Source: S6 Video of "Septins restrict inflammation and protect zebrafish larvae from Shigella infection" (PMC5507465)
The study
The authors inject the bacterium Shigella flexneri into the hindbrain ventricle, a fluid-filled brain cavity, of living zebrafish larvae 3 days after fertilization. They film the response of white blood cells and test what septins, a family of cytoskeletal proteins, do in it.

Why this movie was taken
It is the control for a matching movie of a larva depleted of Sept15, acquired at the same time. This larva received a control morpholino with no known target and a low dose of bacteria (0.5–3.0 x 10^3 CFU). Red: dsRed in neutrophils (lyz:dsRed). Green: GFP-expressing S. flexneri M90T. Macrophages and other host cells carry no marker of their own. Single panel, live confocal microscopy, each frame a maximum projection of optical sections 2 µm apart. Stated interval 2 min; about half of the file's frames are distinct. The printed clock runs from 0 to 20 h, and 0 is 20 min after infection. Scale bar 50 µm.

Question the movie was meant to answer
How do neutrophils and bacteria behave and interact in the hindbrain ventricle over about 20 h in a control larva?

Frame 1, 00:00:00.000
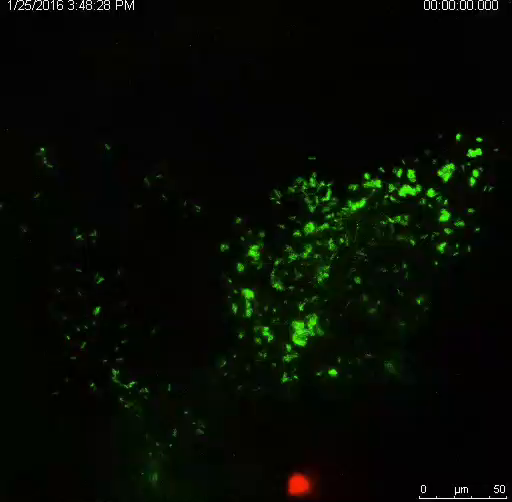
The hindbrain ventricle, a fluid-filled cavity lined by neuroepithelium, has just become a site of infection where innate immunity must work alone, since a 3-day larva has no mature adaptive response. *Shigella flexneri* lacks flagella, so injection and fluid flow largely set where it first lands. In other work with this model, macrophages engulf bacteria early but can be killed by them, while neutrophils engulf and destroy many bacteria and scavenge dead infected macrophages (PMC3764221). Septins assemble into filaments and can cage cytosolic *Shigella*; they have also been linked to restraining inflammation (PMC5894947). With Sept15 intact, this larva provides the baseline for neutrophil recruitment, bacterial clearance and neutrophil survival.

Twenty minutes after infection, the bacteria far outnumber the neutrophils in view. GFP marks single rods a few micrometres long, sparse on one side of the field, and a dense population on the other with many clusters. Most clusters are only 6–9 µm across, smaller than a macrophage, so clumped inoculum or bacteria stuck to the lining explains them best; the largest, about 14 µm, could be a loaded macrophage. In a macrophage-reporter larva filmed from the same stage, only a few bacterial clumps lay in macrophages this early. The only dsRed neutrophil is compact and rounded, lies at the margin away from the main bacterial mass, and shows no GFP inside it, so neutrophil engagement has not visibly begun.

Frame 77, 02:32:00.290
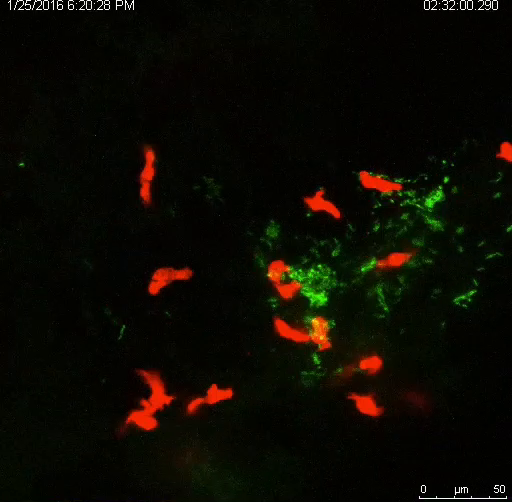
Neutrophils are now being recruited in force: from one cell at the start to three by about 48 min and about a dozen by 2.5 h. Their elongated, branched shapes and changing positions fit amoeboid crawling, in which actin pushes the front and myosin contracts the rear. They are probably following bacterial products and host chemokines, and early arrivals may call in more by releasing LTB4, whose loss reduces late recruitment to zebrafish wounds (PMC8298094).

Neutrophils reached the dense bacterial population by 48 min, one overlapped with GFP by 64 min, and by 76 min a whole group did. One neutrophil now carries speckled GFP across its body, probably phagocytosed bacteria, though a projection cannot exclude bacteria lying above or below it.

Much of the bacterial loss came before the neutrophils massed. GFP in the field had fallen by roughly 40% at 76 min, when fewer than ten neutrophils were present, and by more than half at 2.5 h; the scattered bacteria on the sparse side were mostly gone by 76 min. Unlabelled macrophages, fluid movement out of the imaged depth and fading probably contributed. The main population has thinned and partly gathered into a larger clump, but rods persist, some apparently longer and perhaps growing. Clearance is incomplete.

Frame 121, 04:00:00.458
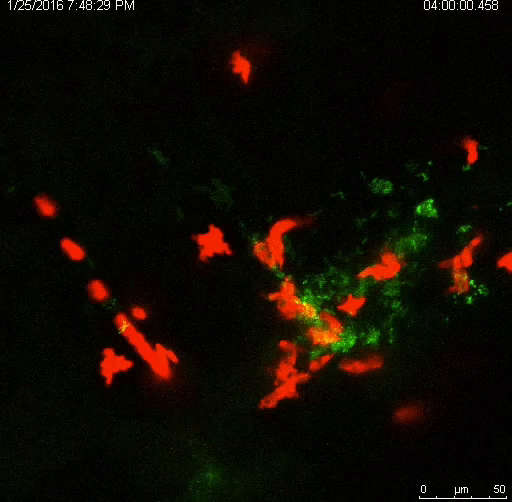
Neutrophils have swarmed onto the main bacterial population. Roughly twenty are in view by 3 h 44 min, with about half packed into a group over the bacteria from about 3 h 16 min. By 4 h this group is looser, though several members still overlap with speckled GFP, strengthening the case for phagocytosis.

One neutrophil overlaps a clump beyond the swarm, so local cues from outlying bacteria probably coexist with the swarm's chemoattractants. A straight row of blunt, similar bodies, some spaced evenly about 28 µm apart and one merged into a smooth rod about 50 µm long, crosses the lone rod that had stayed put since 2.5 h. Such even repetition suggests one neutrophil moving fast along a narrow route, perhaps a vessel, and caught several times in successive optical sections. The row is therefore not a count of cells, and its overlap with the rod is not evidence of capture.

Free rods have become scarcer, and GFP is now mostly granular, hazy or gathered into rounded clusters about 12 µm across without dsRed. These suggest uptake by unlabelled macrophages and partial bacterial breakdown, although bleaching could contribute to dimming. Substantial GFP remains, so infection is being contained but not cleared.

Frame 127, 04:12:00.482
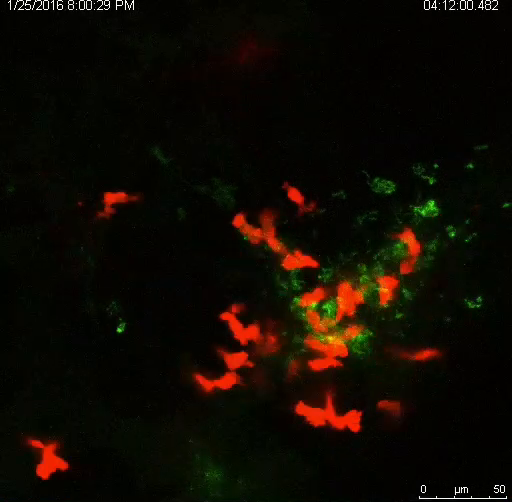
The neutrophil swarm is constantly remodelling, with cells converging and leaving within minutes. Neutrophils packed tightly over the bacterial mass at 4:04 and 4:08, then formed a looser group by 4:12 with gaps between cells. Several still overlap with speckled GFP at its core. Peripheral cells change position and shape too much between frames to follow individually, as expected of fast amoeboid crawling. Shifting attractant gradients, and perhaps receptor desensitization, could make the swarm pulse like this.

Contact does not guarantee removal. Neutrophils that lay over outlying bacteria at 4:00 have moved off, yet GFP remains at those sites, so they probably passed over or merely probed these targets. A rounded GFP cluster beyond the swarm also persists after neutrophils reached it. Its fixed position fits a stationary infected host cell or bacteria attached to the lining.

The row of compact bodies vanished within 4 minutes, as expected if it was one fast cell in transit. Total GFP has changed little, so clearance is much slower than neutrophil movement.

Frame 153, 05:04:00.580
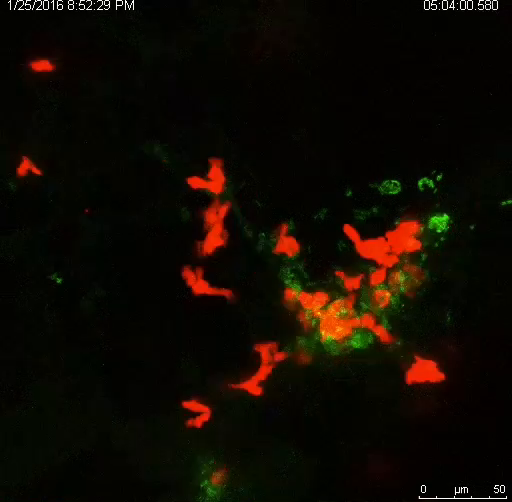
The swarm has settled into a persistent core with a mobile periphery. Neutrophils keep reshuffling over the main bacterial mass for the whole 52 minutes, but a packed group remains there, and by 5:04 several rounded members overlap with extensive GFP. Outer neutrophils stay elongated, mostly GFP-free, and change position quickly. The core cells have probably slowed to phagocytose while others still search, although bacteria above or below them could mimic uptake.

Neutrophils have also found a second focus, a hazy GFP patch away from the swarm whose GFP has roughly doubled in this time, by bacterial growth or gathering. dsRed touched it at 4:24, and from 4:40 a compact neutrophil stays in or beside it in nearly every frame. By contrast, neutrophils crowded against the bright rounded cluster at the swarm's far edge between about 4:32 and 4:48, then withdrew, leaving it intact and compact.

At 5:00 a smooth dsRed body about 140 µm long bends past the second focus and is gone at the next frame. No neutrophil is that long, so a fast cell was probably smeared along a narrow route.

The isolated GFP speck stayed put until about 4:28, then moved about 45 µm away from the swarm in 36 minutes. *Shigella* cannot swim, so an unlabelled macrophage probably carried it, though drift is possible. Scattered bacteria at the periphery are fewer, but the main reservoir remains.

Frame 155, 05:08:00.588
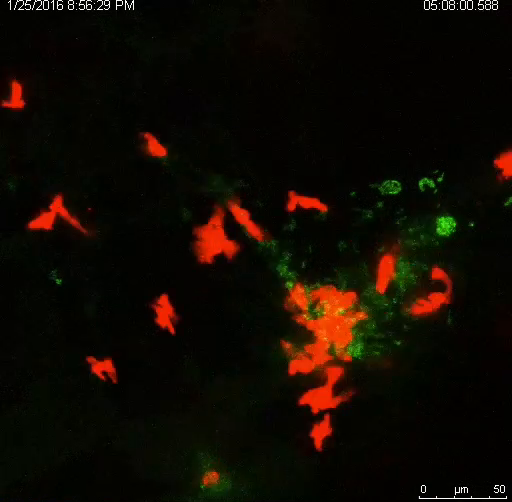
Neutrophils have regrouped within 4 minutes, packing the swarm's core while largely leaving the flank nearest the bright rounded cluster. There, the large dsRed group and several rounded neutrophils overlapping GFP are gone, leaving granular, hazy GFP with only two elongated cells nearby. The rounded cells may have crawled into the core or out of the imaged depth; death and release of bacteria is possible, but no lysis is visible. The core's GFP overlap is now patchier, so my suggestion that its cells had slowed to phagocytose is less secure: the site persists, but its members may exchange quickly.

One compact, rounded neutrophil remains within the GFP haze at the second focus, consistent with sustained engagement. The bright cluster has shifted only slightly, and two nearby GFP rings about 12 µm across keep their shape and place. The rings could be bacteria around the periphery of rounded, unlabelled host cells, currently without neutrophil contact. Total GFP shows no clear fall.

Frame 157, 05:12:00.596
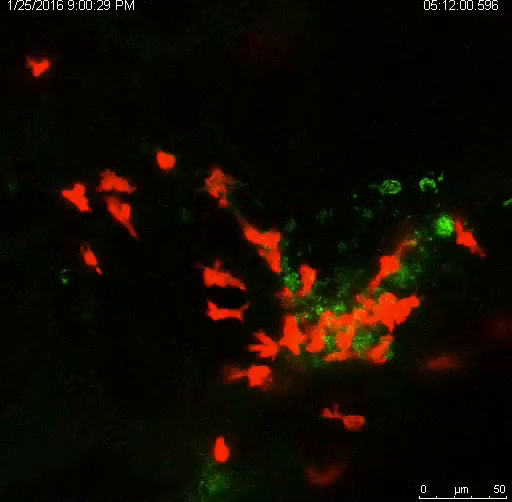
The neutrophil swarm has opened and spread within 4 minutes, changing from a compact mass into a broad band that reaches back over the flank its cells had largely left. Attractant is therefore probably still being produced across the whole bacterial mass, with neutrophils redistributing as local gradients shift. Gaps in the band reveal granular GFP clumps, including one where dsRed had been continuous, so neutrophil coverage has not eliminated these bacteria. More separate neutrophils are now visible, from dispersal, new arrivals or both.

A neutrophil again lies against the bright rounded cluster, which stays compact, and the two GFP rings remain unchanged. At the second focus, the haze persists but now lacks dsRed, with a smooth, blunt neutrophil just outside it. If this is the cell that had stayed there since about 4:40, it has left after roughly half an hour without removing the bacteria.

The isolated GFP speck paused after 5:04 and has now moved about 4 µm back toward the swarm. A pause and a turn fit carriage by an unlabelled macrophage better than steady drift, though the step is small.

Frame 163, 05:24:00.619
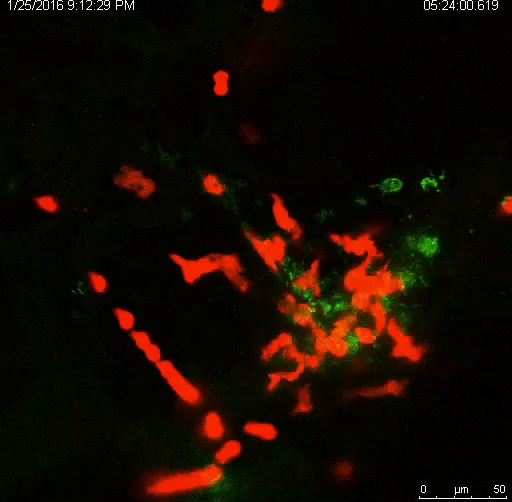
A neutrophil is probably racing along a blood vessel or similar narrow channel beside the swarm. One smooth, sausage-shaped body about 40 µm long lay on a straight path at 5:16 and another farther along it at 5:20; at 5:24 a chain of blunt bodies follows that path and bends past the second focus. One of them is scalloped and over 60 µm long, too long for a single neutrophil, while crawling neutrophils in the same frame stay branched. One or a few fast cells were therefore probably caught repeatedly in successive optical sections, so the chain does not give their number. Repeated use of one route still favours confinement, but whether cells are arriving or leaving is unclear. The dsRed now at the second focus may be passing cells.

The swarm packed together at 5:16, then loosened. Rounded neutrophils in its core carry speckled GFP, consistent with phagocytosis, but GFP clumps persist between them.

After neutrophils passed close by, the bright rounded cluster shifted about 15 µm and became looser, weakening the idea that it is anchored. An infected host cell may be moving or breaking down, or bacteria may be dispersing. Both GFP rings remain in place.

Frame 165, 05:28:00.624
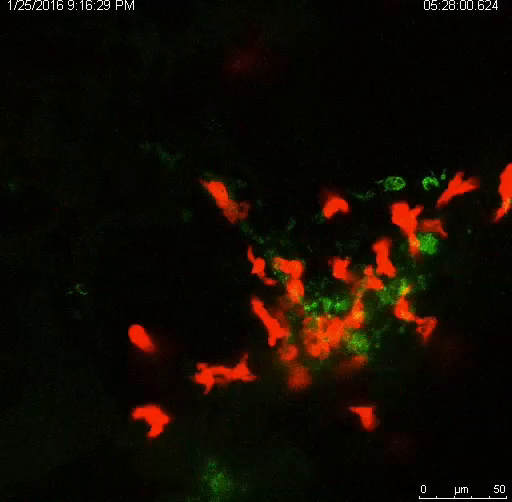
The neutrophil swarm has loosened again, and its cells are probing targets around the edge of the bacterial mass. The dense group on the flank has broken into separate crawling cells. Others now press against the bright rounded GFP cluster, one overlapping its margin, and an elongated neutrophil has come close to the nearer GFP ring. Both rings and the cluster persist. The cluster looks compact, though neutrophils now cover part of the haze beside it, so breakdown looks less likely than I suggested.

Rounded, GFP-speckled neutrophils still occupy the core, so probable phagocytes may stay there while surrounding cells exchange. GFP clumps between them remain in place.

The chain along the probable vessel has gone within 4 minutes, leaving one smooth, elongated neutrophil near its path. This fits one or a few cells in rapid transit better than a queue, but does not give their direction. Two irregular neutrophils beside the path could have crawled out, although their origin is untraceable. The second focus is free of dsRed again with its GFP undiminished, so neither the passing cells nor the neutrophil that stayed there before 5:12 cleared it.

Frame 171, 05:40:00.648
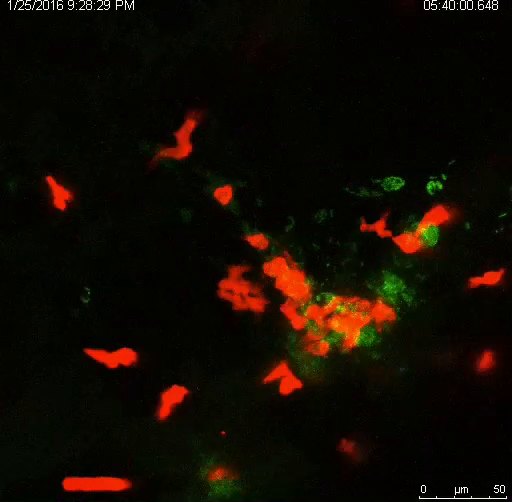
The neutrophils have closed back over the bacterial mass, continuing the swarm's cycle of loosening and packing. They pulled together by 5:32, and by 5:36 several rounded core neutrophils overlapped with speckled GFP, extending the case for phagocytosis. By 5:40 neutrophils cover much of the clump row left exposed at 5:28, while the flank GFP lies bare. An arm of neutrophils now follows the faint GFP streak leading from the core, perhaps guided by the tissue lining and its bacteria.

Neutrophils came up beside both GFP rings at 5:32 and had left by 5:36 with the rings intact, so if these are infected host cells, their bacteria probably escape attack. The bright cluster, free of contact at 5:32 and 5:36, is now flanked by two neutrophils but persists.

At the second focus, dsRed lay alongside at 5:36 and overlaps the edge now, so brief engagement is possible again. A smooth, straight neutrophil about 40 µm long, beyond that focus, fits confinement in a vessel or smearing during rapid transit.

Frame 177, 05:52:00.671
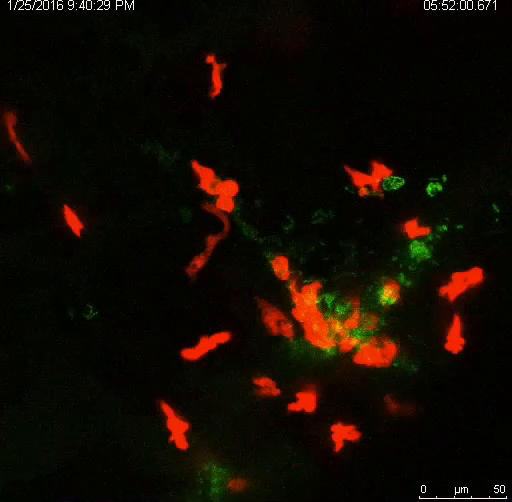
Neutrophils have now engaged the flank clump that lay bare at 5:40. It was still exposed at 5:44, a neutrophil pressed against it at 5:48, and by 5:52 a compact, rounded neutrophil overlaps strong GFP there, with only small GFP patches beside it. Uptake could have begun, but a neutrophil lying over an intact clump would look the same, and earlier contacts of this kind left their targets in place. A rounded GFP mass at the core's edge is also less distinct, but neutrophils may simply be covering it.

The arm of neutrophils along the GFP streak lengthened by 5:48, then broke apart, re-exposing the streak with its GFP still present. Another neutrophil has reached the nearer ring and overlaps the bacteria beside it, while the ring stays intact. The bright cluster has shifted about 10 µm and persists after repeated contacts. Contact is therefore spreading along the flank, but no loss of bacteria can be shown yet.

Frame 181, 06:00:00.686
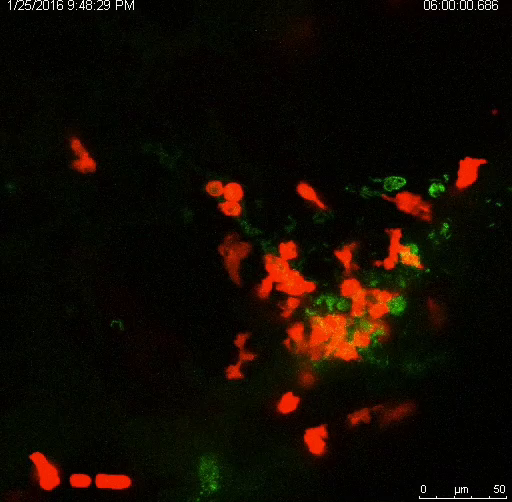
The flank clump at the swarm's edge has survived its neutrophil contact: by 5:56 its rounded GFP was bare again, and it persists at 6:00 with neutrophils pressed against it, so the neutrophil seen there at 5:52 was probably lying over it. The bright cluster, bare at 5:56, is now partly overlapped by a neutrophil. The swarm packed together at 5:56 and has since split into groups, uncovering the same GFP clumps. Both rings remain intact after further contacts.

Three neutrophils on the GFP streak behave differently. They have stayed in place for 8 minutes and are now nearly spherical, one with a dimmer, GFP-tinged centre since 5:52. They have probably stopped to handle ingested bacteria, although rounding can also precede death.

The isolated GFP speck moved about 17 µm toward the swarm, mostly before 5:56. This stop-and-go favours macrophage carriage over steady drift. Two smooth, blunt bodies lying end to end near the second focus again suggest vessel transit.

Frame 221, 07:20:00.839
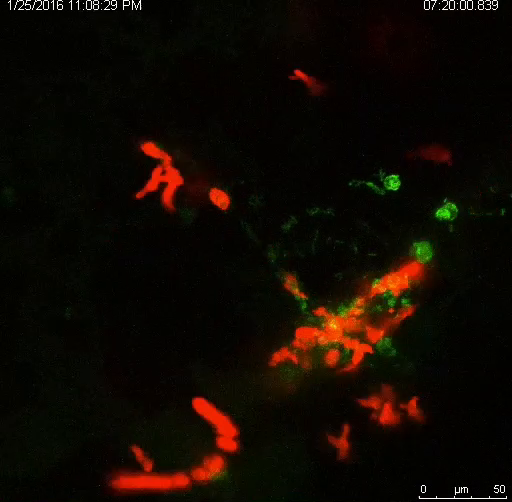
Neutrophils are dismantling some bacterial refuges while others survive. The flank clump, still rounded at 6:56, had broken into granular GFP patches by 7:04, and neutrophils now surround the pieces. An infected host cell probably ruptured or was attacked, although neutrophils could have torn up a bare clump. The second focus also shrank and dimmed to about a quarter of its 6:00 GFP by 7:04, with no dsRed over it, suggesting local clearance.

The bright rounded cluster persists despite a neutrophil touching it. The nearer ring has become rounder, and the other has filled in and moved about 14 µm toward the swarm, fitting living or dying host cells better than bacteria fixed to the lining.

The core packed, then opened at 7:04 and spread into a band. Neutrophils largely left the GFP streak, exposing faint bacteria. The rounded trio was already gone by 6:16, replaced by crawling cells, so lasting arrest or death is unsupported.

The lone GFP speck travelled about 35 µm toward the swarm by 6:16, then was lost from view. Fast neutrophils keep using the route past the second focus: spots in a row at 6:04, a scalloped body about 70 µm long at 6:16, and smooth curved bodies at 7:12 and now. The recurring path strengthens the vessel interpretation, but each chain is probably one or a few cells imaged repeatedly.

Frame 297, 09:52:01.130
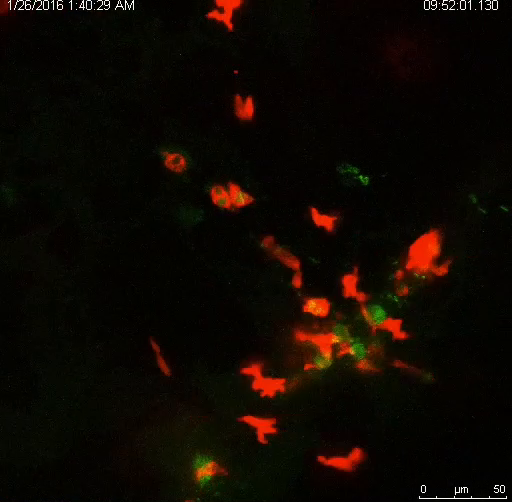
The neutrophils have moved from massed swarming to dispersed, sustained work while the bacterial mass shrinks. They still packed the core at 7:44, had thinned there by 8:36, and now surround it mostly as separate crawling cells, probably because falling bacterial load weakens attractant output. A last chain of smooth bodies on the vessel-like route at 7:44 was gone by 8:08.

The two ring-shaped GFP bodies broke up in turn. The nearer loosened and faded by 7:44. The other, touched by a neutrophil about 7:28 but still compact at 7:48, swelled and came apart into separate rods between 7:52 and 8:00 with no dsRed over it. Their granules then dwindled. This fits infected host cells rupturing and exposing bacteria, rather than being torn open by neutrophils. In the core, granular clumps gave way to rounded, hazy GFP bodies, probably degrading bacteria inside unlabelled phagocytes, although surviving bacteria are not excluded.

A compact neutrophil beyond the GFP streak appears to hold its place throughout, and a ring-shaped one nearby since 8:08; GFP-tinged hollows suggest large phagosomes and prolonged digestion, or early death.

GFP has strengthened again at the second focus, with dsRed overlapping it, so my suggested clearance there was wrong; bacteria probably survived and multiplied or were brought there.

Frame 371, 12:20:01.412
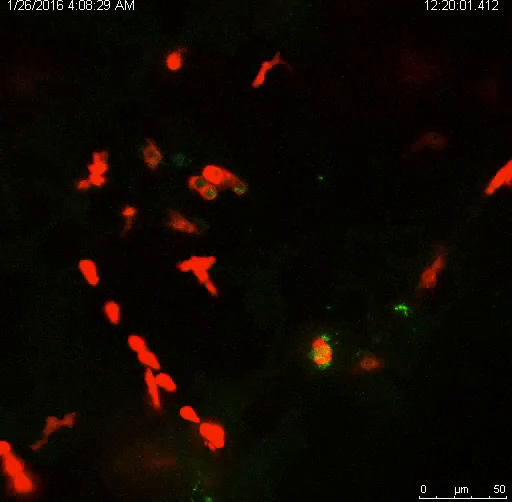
The larva has now cleared most of the bacterial reservoir, and the swarm has dissolved with it; GFP in the field is only a few per cent of its starting level. The core's hazy GFP bodies dwindled to one by 10:40 and gave way to loose granules by 11:04, which fits rupture or breakdown of infected host cells. By 12:20 the core is reduced to one compact neutrophil speckled and rimmed with GFP, probably phagocytosing, plus a small, bright, uncovered clump that may be surviving bacteria. Less attractant would explain why neutrophils no longer gather there.

The second focus flared before it failed. Under neutrophil contact its GFP roughly doubled, condensing by 10:32 into a very bright, rounded body about the size of a host cell, so bacteria had probably multiplied or been packed into one cell. It stayed bright at 10:56, then came apart into haze by 11:04 and faded, with only specks left. Rupture of an infected cell followed by removal or dispersal would fit.

An outlying clump, touched by neutrophils at 10:16 and 10:40, lost part of its GFP when one covered it at 11:56 and is now nearly gone, making uptake likely.

Beyond the former streak, GFP-containing hollow neutrophils persisted throughout, favouring prolonged digestion over rapid death. Another evenly spaced chain of blunt bodies suggests rapid vessel transit, direction unknown.

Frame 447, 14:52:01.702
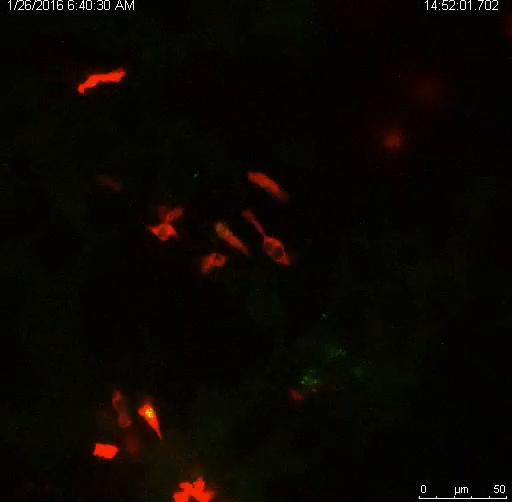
The infection is now in its mopping-up phase: bacteria are sparse, swarming has not resumed, and fewer neutrophils patrol the field. By 13:36 fewer than ten separate cells remained, although brief chains of smooth bodies at 13:32 and 14:08 show that fast transit continues. The bright clump left uncovered at 12:20 had a neutrophil over it at 12:24, loosened and lost most of its GFP by 12:36 with none over it, and dwindled to a rod or two that were gone by 13:12. Partial uptake or break-up by that neutrophil is likely.

At the core, the GFP-rimmed neutrophil had moved off by 12:24, exposing several rounded GFP bodies, so it had been lying over them and my reading of phagocytosis there was at best partial. The bodies shrank to granules that dimmed and scattered despite neutrophil visits around 14:00, leaving a hazy remnant, probably debris with a few survivors.

The hollow neutrophils drift toward the core, still crawling and extending tails, while GFP in their hollows fades. This supports continuing digestion in living cells, though some hollows could be nuclei and bleaching could contribute. Near the second focus, neutrophils have gathered again, and one contains strong GFP, suggesting recent uptake, perhaps of a residual pocket.

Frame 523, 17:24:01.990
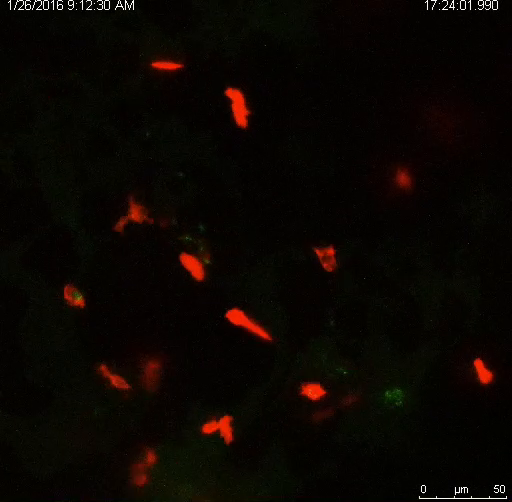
Clearance has stalled: after reaching its lowest level around 14–16 h, residual GFP is rising again in a small refuge. At 15:20 a neutrophil with GFP filling its centre lay beside the strongest core granules, so some were probably engulfed. The main group of granules instead moved away as a unit, about 40 µm between 15:16 and 16:08, and drew together into a rounded, granular body about 12 µm across without dsRed. Non-motile bacteria travelling together at nearly 1 µm/min were probably carried by an unlabelled macrophage. The body has since held roughly its place and grown about 50% brighter by 17:24, although neutrophils pass nearby. Bacterial growth inside a host cell would fit; further packing or a shift in depth could also brighten it.

The dim, hollow neutrophils dispersed or were lost from view, while GFP granules became exposed beside them from 16:32. They may have shed undigested material or died, so my case for steady digestion in living cells is weaker, but no lysis is visible.

Neutrophils still enter and leave: roughly a dozen remain, more than at 13:36, but spread out. Those near the second focus mostly dispersed, suggesting no strong shared attractant persists. One at the periphery contains GFP, so scavenging continues.

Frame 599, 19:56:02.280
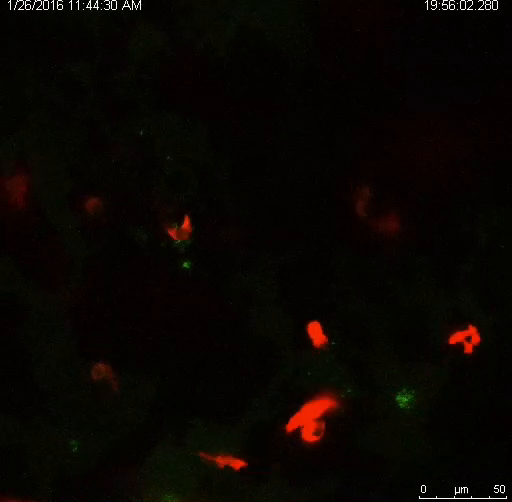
At about 20 h, the larva holds the infection to a few pockets, but these pockets are persisting and brightening rather than being removed. The rounded GFP body shifted only about 7 µm and gained roughly 30% in GFP since 17:24, even though a neutrophil lay over it at 17:40 and others pressed close until 17:48. Beside the earlier hollow cells, granules survived several neutrophil visits and tightened into a small, increasingly bright speck plus fragments, now straddled by a neutrophil. Bacteria multiplying in sheltering host cells could explain both, as could packing of undigested material; a general change in imaging is unlikely because tissue background and many neutrophils stayed dim.

Roughly ten neutrophils remain in view, some dim, and none have re-formed a swarm; even the large dsRed patch near the former core looks like two or three overlapping cells. The pockets evidently emit too little attractant to call neutrophils in.

Dim, hollow neutrophils still crawl and extend tails, making widespread death less likely than I suggested, though individual cells cannot be traced. A GFP-containing peripheral neutrophil probably crawled inward by 18:16 with its cargo, supporting uptake. A faint clump moved about 25 µm by 19:04 before settling, perhaps in a macrophage. GFP cannot tell live bacteria from undigested remnants, so this control shows strong reduction with persistent neutrophils, not proven sterility.

